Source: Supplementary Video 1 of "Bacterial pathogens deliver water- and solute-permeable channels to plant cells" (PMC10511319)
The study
AvrE, from Pseudomonas syringae, is a large protein that the bacterium delivers into plant cells and whose biochemical function was unclear. The authors express AvrE-family proteins in Xenopus laevis oocytes, among other systems, to test what they do to a cell.

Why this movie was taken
It compares how oocytes with and without AvrE respond to an osmotic challenge. Oocytes were injected with 20 ng avrE cRNA and left 24 h to make protein, then moved from 200 mOsm saline to 40 mOsm saline (diluted fivefold). Left panel: control oocytes (per the methods, injected with water). Right panel: AvrE oocytes. Five oocytes in each. Stereomicroscope images (×7.5) with no fluorescent marker; the dark and orange colours are not a reporter. One image every 20 s, played at 3.33 images per second; imaging began immediately after transfer and in this assay lasted about 10–20 min. No clock or scale bar is visible.

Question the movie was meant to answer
Do the size, shape or integrity of oocytes change after transfer to dilute saline, when and where on the cell, and does this differ between control and AvrE?

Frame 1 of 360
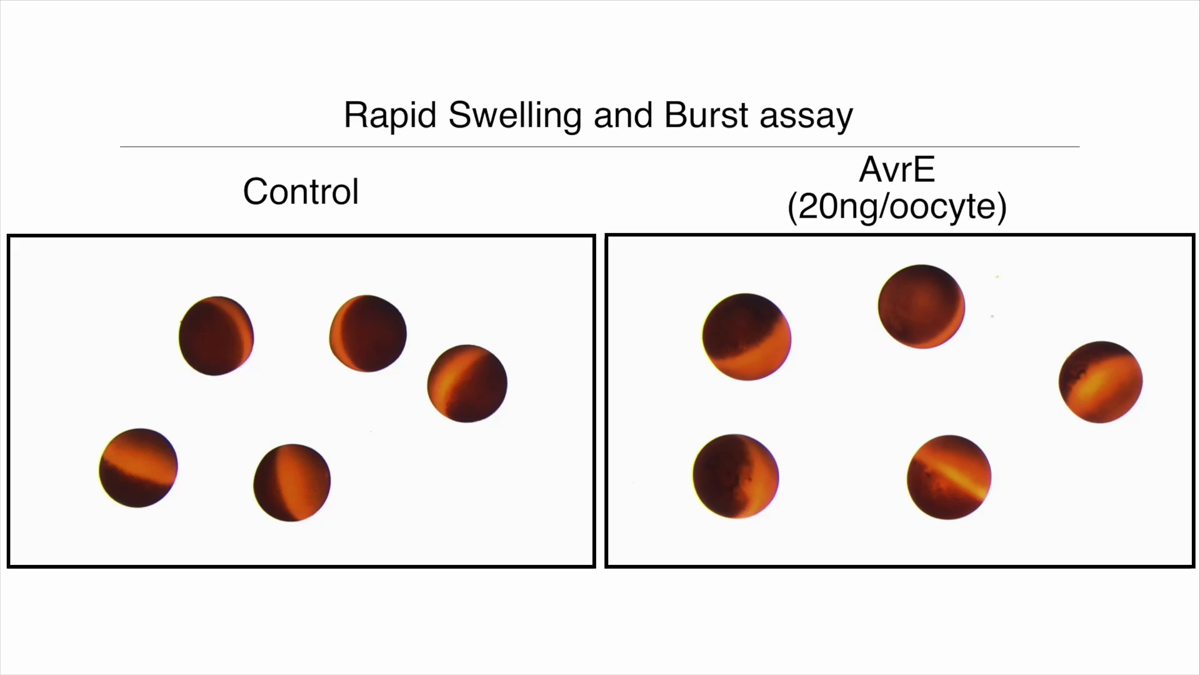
Each Xenopus oocyte is a single giant cell, and all ten are intact just after transfer, with smooth outlines and no leaked yolk. The dark animal half carries pigment granules in its cortex, while the paler vegetal half is rich in yolk; the oocytes lie at different tilts, so each shows a different share of the two. Outside the plasma membrane, a thin, fibrous vitelline envelope helps resist stretching.

The fivefold dilution leaves the cytoplasm far more concentrated than the bath, so water is drawn inward. Oocytes normally live in dilute pond water after being laid as eggs, and their membrane is known to pass water slowly, which is why they are a standard test for added water pathways such as aquaporins. If AvrE makes the membrane more permeable to water, its oocytes should swell faster and may rupture.

The AvrE oocytes already look roughly a tenth wider than controls. They may have gained water during expression or in the first moments after transfer, but batch or magnification differences could also explain this. Three also have a ragged, mottled pigment border, unlike the smooth control borders, perhaps from a disturbed cortex or from injection. One frame cannot show swelling, so each cell's own starting size is the baseline.

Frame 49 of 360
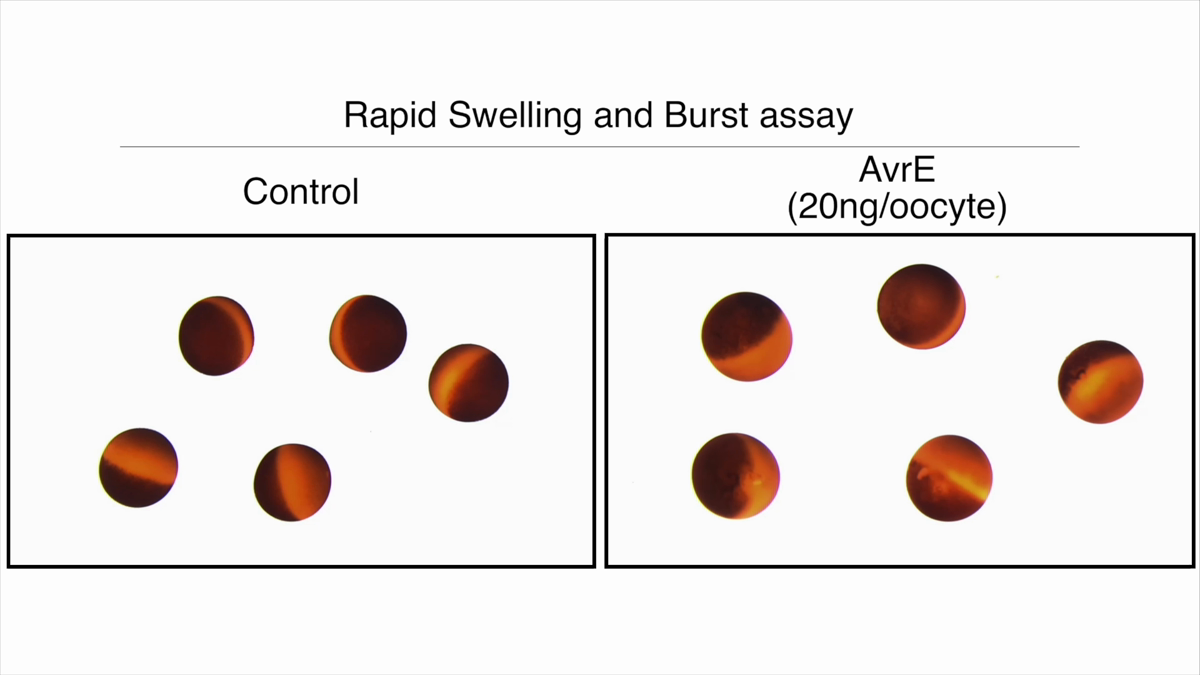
The AvrE oocytes are taking up water about seven times faster than the controls. Each AvrE cell has widened by 1.5–2.5% from its own starting size, a small but steady and shared rise. For a sphere, that means roughly 5–8% more volume in two minutes. The controls widen by only 0.2–0.4%, as expected for a membrane that passes water slowly, so the same osmotic gradient is having much more effect on AvrE cells.

Two AvrE oocytes also change locally. In one, a small pale mark appears early within the mottled pigment border and lengthens into a curved streak; in the other, a pale spot appears later at the same kind of site. Probably the stretched cortex is giving way there, letting pale, yolky cytoplasm push out, but pigment pulling aside would look similar. The marks may follow old injection wounds, with AvrE-driven swelling adding the strain. All ten outlines remain whole, so no cell has burst open.

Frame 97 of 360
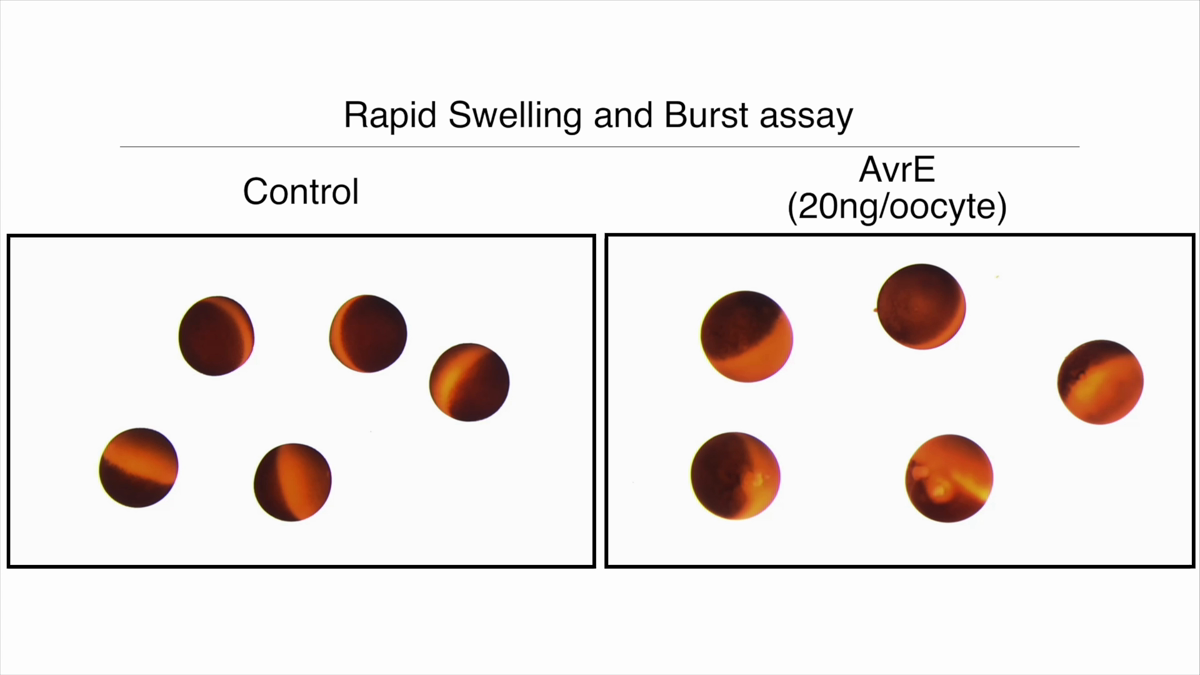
Four of the five AvrE oocytes keep swelling almost as fast as before while weak points open in their surface. They widen by another 1.6–2.1% in this interval and are now roughly 4–5% wider than at the start, against 0.5–0.8% for the controls, whose pigment borders stay smooth.

In the AvrE oocyte with the curved streak, a second pale patch steadily enlarges in the pigmented cortex nearby and becomes a rounded, bright-centred lump. That shape favours yolky cytoplasm pushing outward over pigment merely pulling aside, though it doesn't exclude the latter. The pale spot in its neighbour grows only slightly. A third AvrE oocyte develops a tiny nub on its outline early in the interval, away from any visible pigment border, and it persists: probably a first bead of cytoplasm escaping through a small hole in the membrane and envelope.

This third cell is also the exception in size. Its widening slows to about 0.5% once the nub shows, so even a small leak may relieve pressure and offset water entry. In the other four, continued water entry probably strains the vitelline envelope, so weak points, perhaps injection sites, give way. No oocyte has ruptured wholesale.

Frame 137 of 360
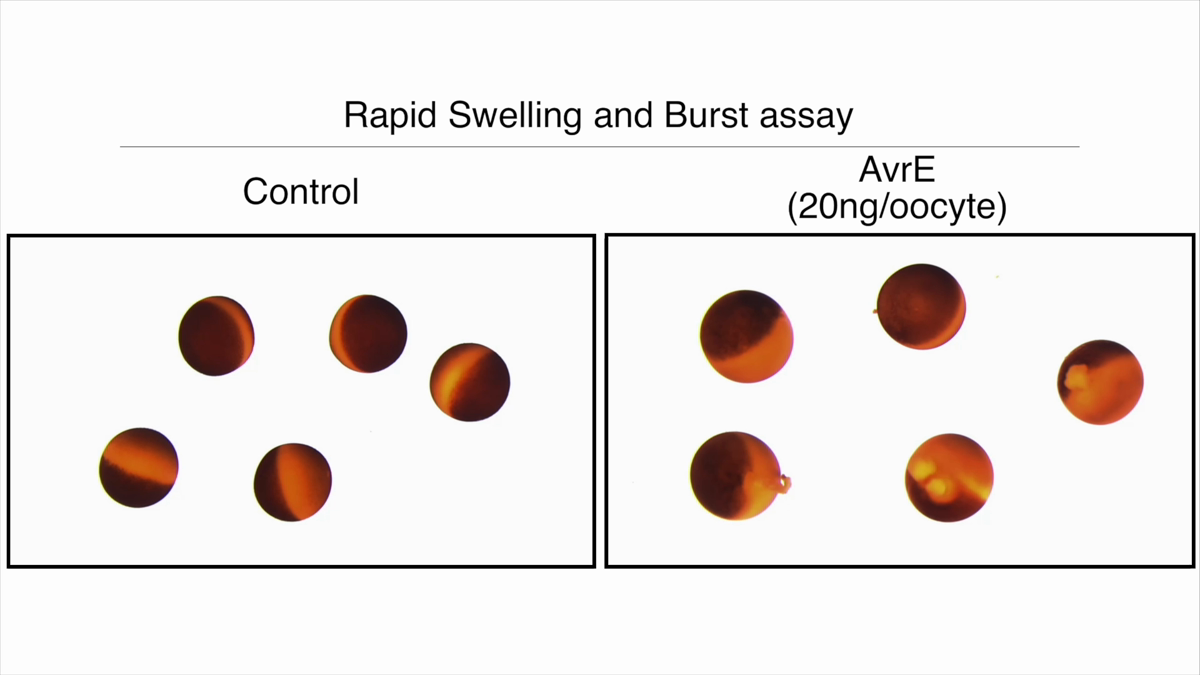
Pressure inside the AvrE oocytes is now probably pushing yolky cytoplasm out through small breaches. In the oocyte with the pale spot, material reaches the cell's edge midway through the interval, then lengthens into a curled strand outside the outline. This is the clearest sign yet of extrusion, since pigment merely pulling aside could not project beyond the cell. The strand stays together, as expected of thick, yolk-packed cytoplasm squeezed through a narrow hole.

A further AvrE oocyte gives way at its mottled pigment border, where a pale lump appears and grows quickly into a lobed mass over the pigmented cortex. In the oocyte with the rounded lump, that lump changes little while the patch beside it brightens and broadens. The tiny nub elsewhere barely lengthens, and the fifth AvrE cell shows no leak.

Swelling now depends on leakage. The leak-free fifth cell keeps widening, to 6% above its start (about a fifth more volume), and the cell with the strand reaches 5%. The two cells with lobed or paired lumps level off near 4.5%, and the nub cell near 2%, so their leaks may be balancing water entry. Controls have widened by only about 1% and remain smooth, so this exposure to dilute saline alone does not explain the breaches.

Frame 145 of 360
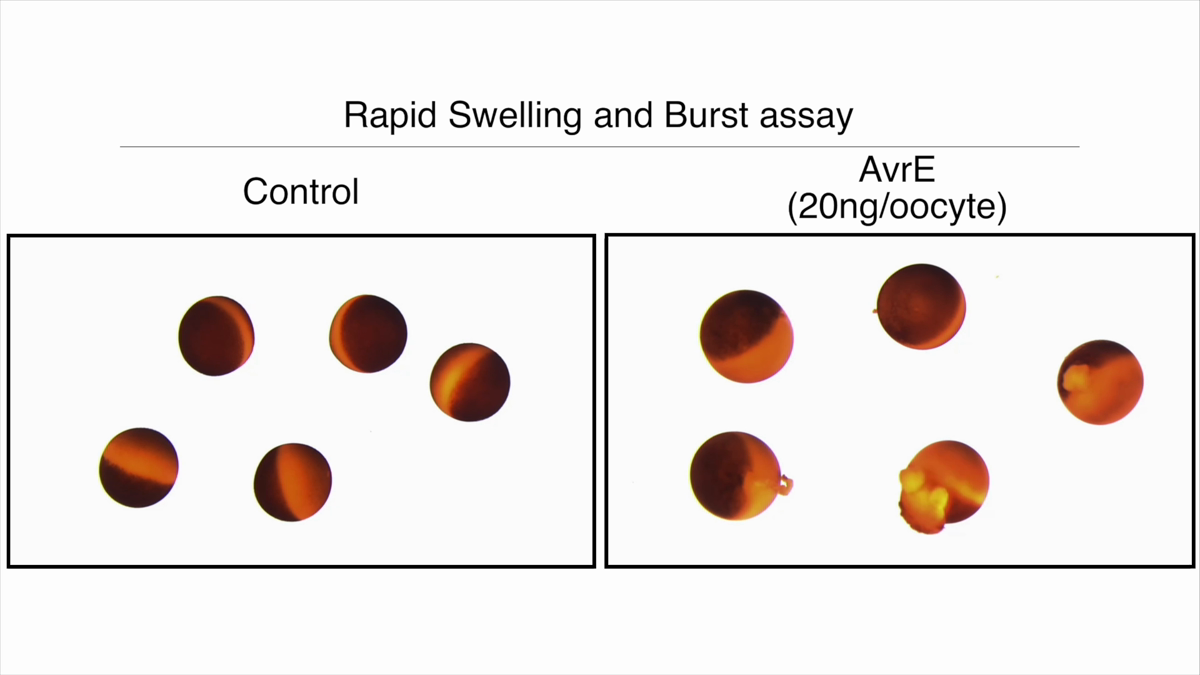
One AvrE oocyte has now burst: the cell with the rounded lump and neighbouring bright patch suddenly expels a large, lobed mass of yolky cytoplasm. The mass spreads from the two weak sites across the pigmented cortex and well beyond the cell's outline. This took no more than one 20 s imaging step, after a long, slow build-up. Probably the plasma membrane and vitelline envelope tore between or around the small breaches, letting stored pressure drive the contents out at once. The mass's dark, ragged rim may be pigmented cortex carried along.

The remaining cell body draws its far edges inward and becomes about 6% narrower, smaller than at the start of the recording. If it stays near spherical, it has lost about a sixth of its volume in that one step, as expected when a stretched envelope recoils around escaping contents. Pigment merely pulling aside no longer explains this cell's lump, and earlier leakage evidently did not relieve enough pressure to prevent rupture.

The other AvrE leaks barely change, the fifth AvrE cell stays intact and still swelling, and controls remain whole.

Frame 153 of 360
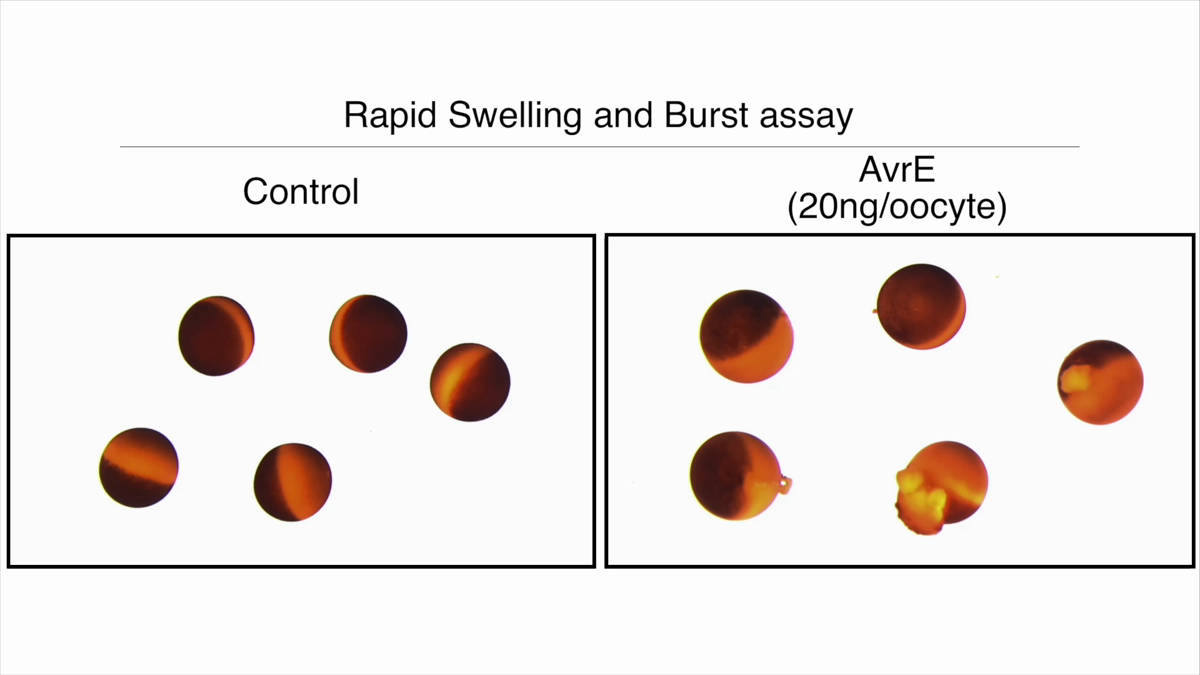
The burst AvrE oocyte has spent most of its driving pressure: after the sudden rupture, its expelled cytoplasm creeps outward only slightly over what is probably one further 20 s imaging step. The lobes beside the tear extend a little farther past the cell's outline, while the remaining body keeps nearly the same size. A fast expulsion followed by slow oozing fits a stretched envelope that recoiled once torn. The mass holds together instead of dispersing into the saline, probably because its yolk platelets are densely packed, and it may partly plug the opening.

In the AvrE oocyte with the lobed mass over its pigmented cortex, that mass broadens slightly, so its breach is probably still leaking under pressure. The neighbour's curled strand shifts subtly without clearly lengthening, and the tiny nub is unchanged. The fifth AvrE oocyte shows no clear leak. Controls keep their size and smooth outlines in the same dilute saline.

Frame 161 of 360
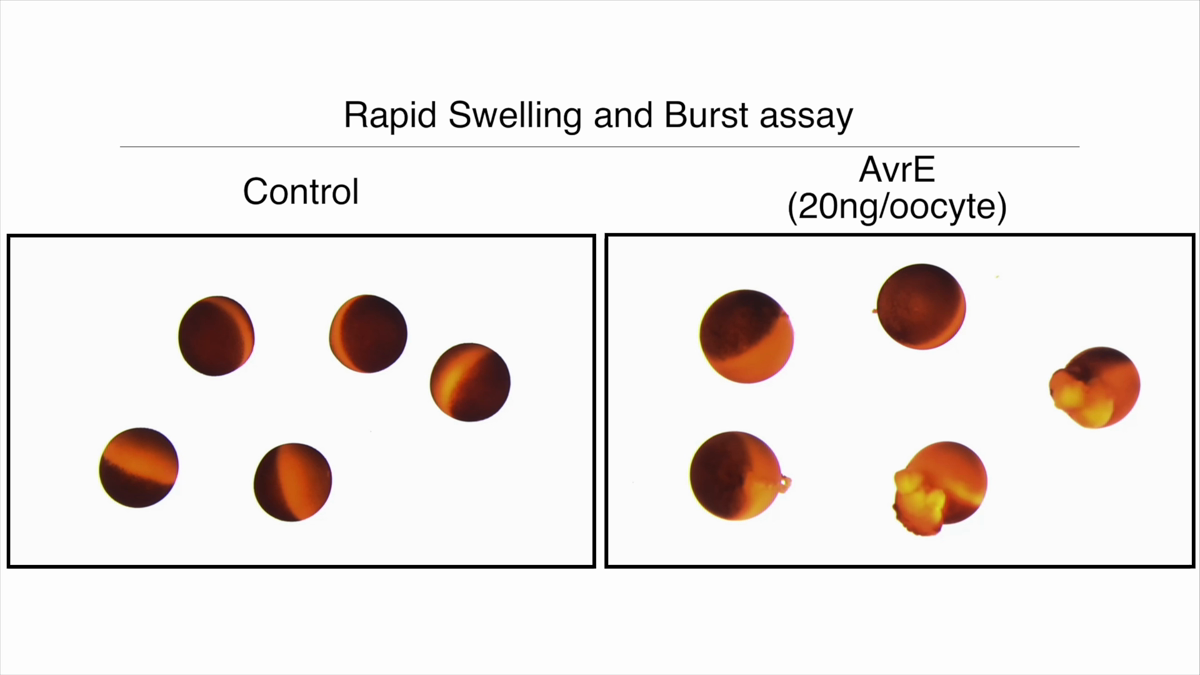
A second AvrE oocyte has burst, the one whose lobed mass had been broadening over its pigmented cortex. Yolky cytoplasm now bulges well beyond the cell's outline at that breach, and another pale lobe spreads over the vegetal side, so the tear has probably widened from the existing weak point. This again took no more than one 20 s imaging step. Dark pigment on the bulge's edge suggests that torn cortex was carried out with the yolk. The far edges of the cell body draw inward and it becomes roughly 7% narrower, much like the first burst, consistent with lost volume and recoil of the envelope, though the cell may also have turned a little.

Two AvrE cells failing the same way about 40 s apart, after both had stopped widening near the same degree of swelling, favours a shared build-up of pressure over one unusually fragile cell. The first burst cell's mass barely creeps further. The curled strand and tiny nub hold steady. On the fifth AvrE oocyte, a small dark point now stands out from the outline at the pigment border, possibly the first sign of a breach there. All five controls remain whole, only about 1% wider than at the start.

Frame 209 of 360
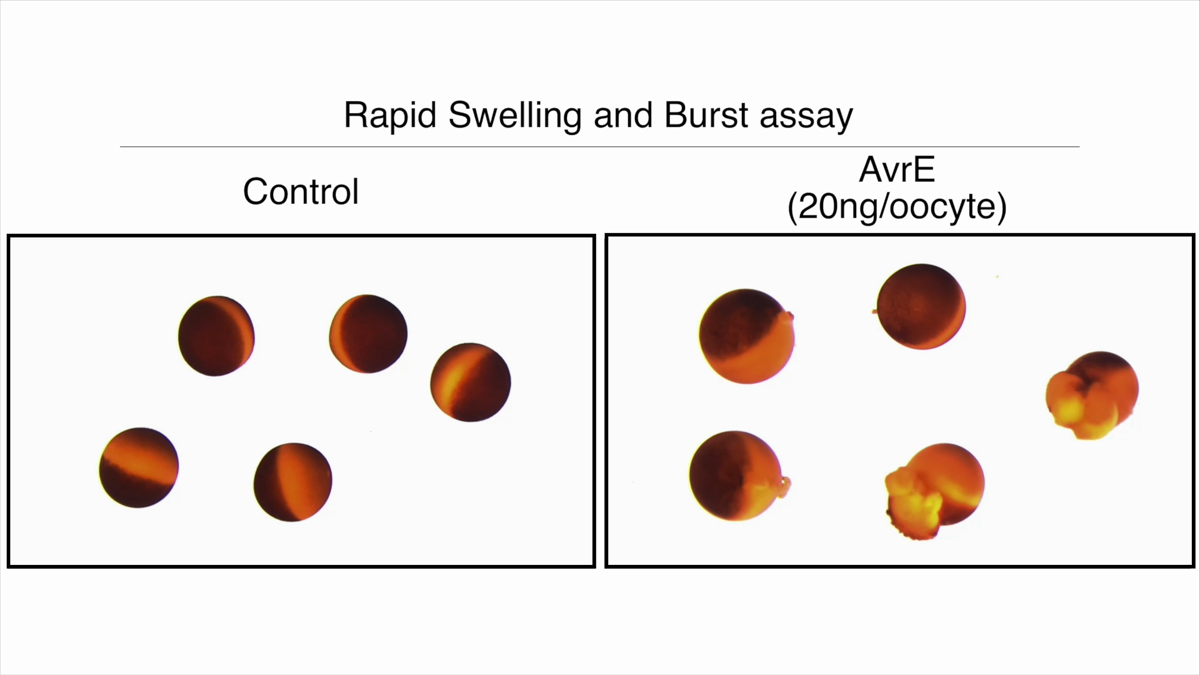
The fifth AvrE oocyte is also giving way: the small dark point on its outline at the pigment border grows into a pigment-tipped nub. It appears gradually, and the cell stays round and keeps swelling, to about 8% wider than at the start (roughly a quarter more volume). This is probably a small breach pushing out a bead of cytoplasm, with pressure still held inside. All five AvrE cells now show a probable breach, which makes chance damage to a few cells a weaker explanation, although old injection wounds may still set where they fail.

The second burst oocyte keeps pushing yolk out slowly over two minutes. Its lobes round up, spread over the cell body and extend farther past the outline, probably driven by leftover envelope tension and by water entering the exposed cytoplasm. The first burst cell's mass creeps out only a little more. The curled strand and older nub hold nearly steady, while the strand's cell body still widens slightly. All five controls keep smooth outlines and swell only slowly, by 1.3–1.7% so far.

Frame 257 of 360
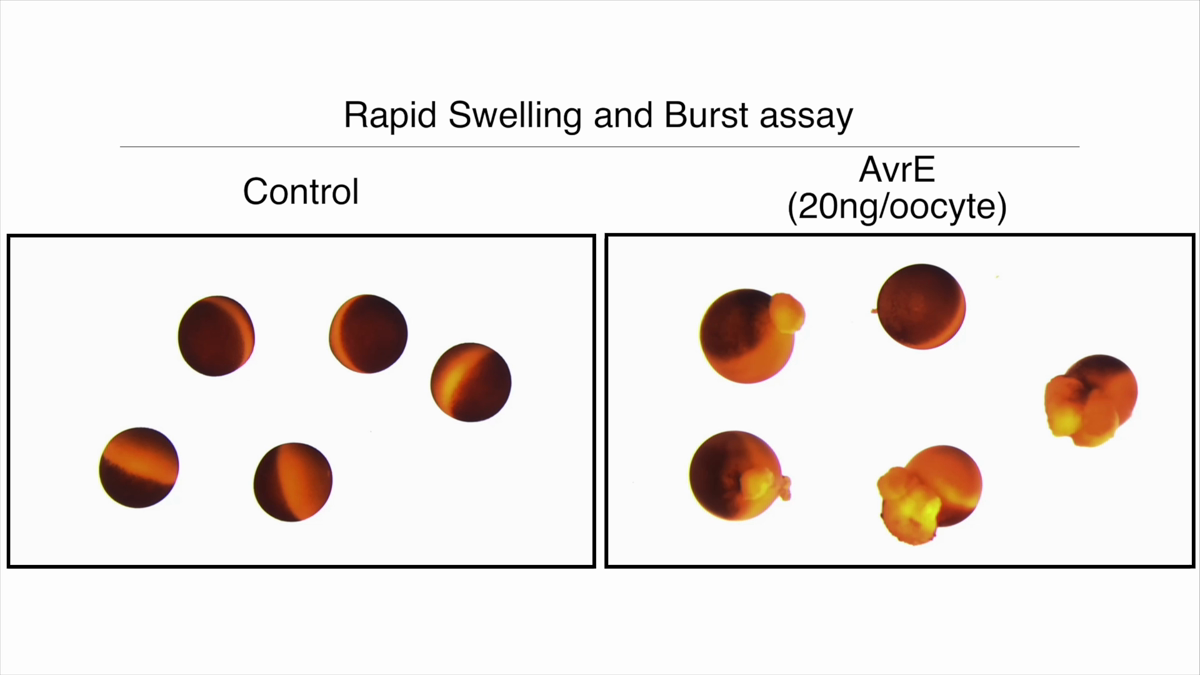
The fifth AvrE oocyte's small breach has become a steady outflow. Its nub swells over two minutes into a rounded mass of yolky cytoplasm, growing faster in the second half. The cell body widens a little more, to about 8.4% above its start, then narrows by about 1% as the mass enlarges. Outflow has therefore probably begun to exceed water entry, which supports the earlier guess of a real leak under pressure. The gradual growth suggests a hole that widens slowly instead of tearing open. The pigment border also shifts near the leak, perhaps because cortex is drawn toward it or the cell turns.

The oocyte with the curled strand opens a probable second outlet: partway through the interval, a pale patch appears just inward of the strand, then grows into a bright lump over the pigment border. Its body had still been widening, to about 7%, so its first leak evidently did not relieve the pressure, or had partly plugged.

Both burst cells keep oozing as their bodies shrink slightly. The tiny nub hardly changes, but its cell is now narrowing very slightly instead of swelling, so AvrE cells fail at different rates. All five controls remain intact, about 2% wider than at the start.

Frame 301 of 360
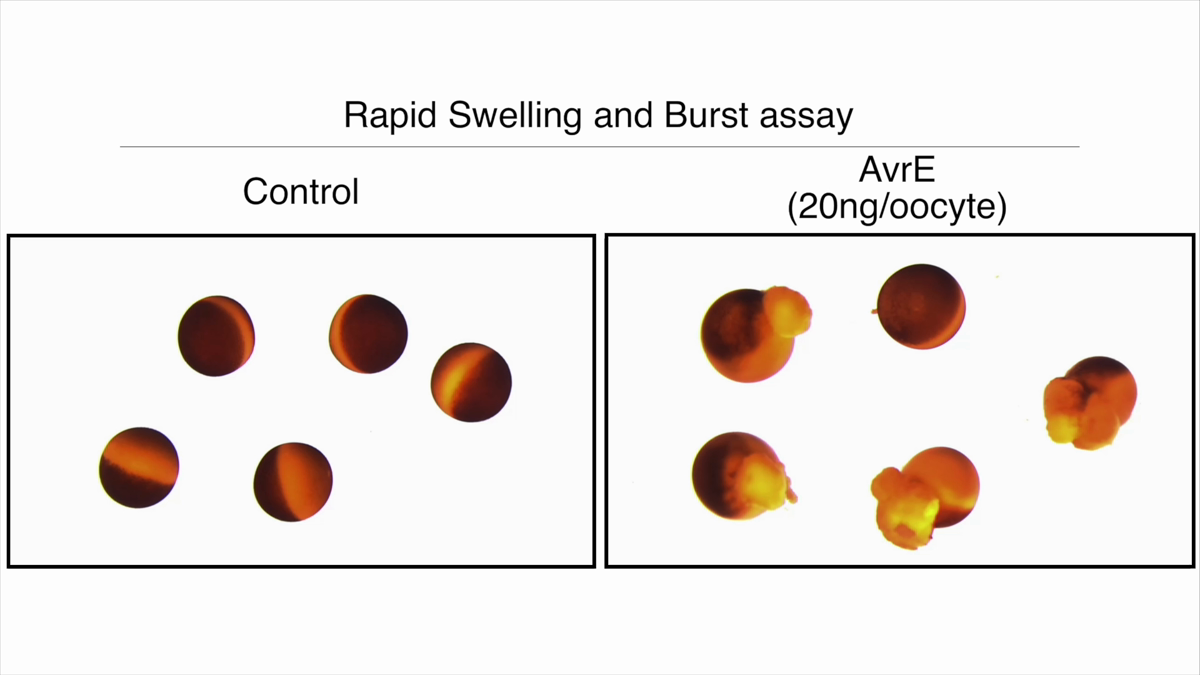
The AvrE oocyte with the curled strand is now losing cytoplasm mainly through its second outlet. The bright lump expands sharply in the first 20 s, then keeps broadening more slowly until it reaches the cell's edge and meets the strand's base. As it does so, the cell body narrows by about 2%, losing roughly 6% of its volume if near spherical. The strand lengthens only slightly, so the newer, wider hole is probably the easier path. Pale streaks break up the pigmented cortex beside the lump, perhaps because the cortex is tearing or being pushed apart from below. The opening is sudden, but the body stays wider than at the start, so this is a milder, partial version of the two bursts.

The fifth AvrE oocyte's mass also grows, mostly early, then slows while its body, about 1% narrower, stays round. Falling pressure or thick yolk partly plugging the hole could explain that slowing.

Both burst cells only reshape and creep, suggesting little driving force remains. The tiny nub stays nearly stalled on an otherwise whole cell, and all five controls keep their outlines and their slow swelling, a little over 2% on average.

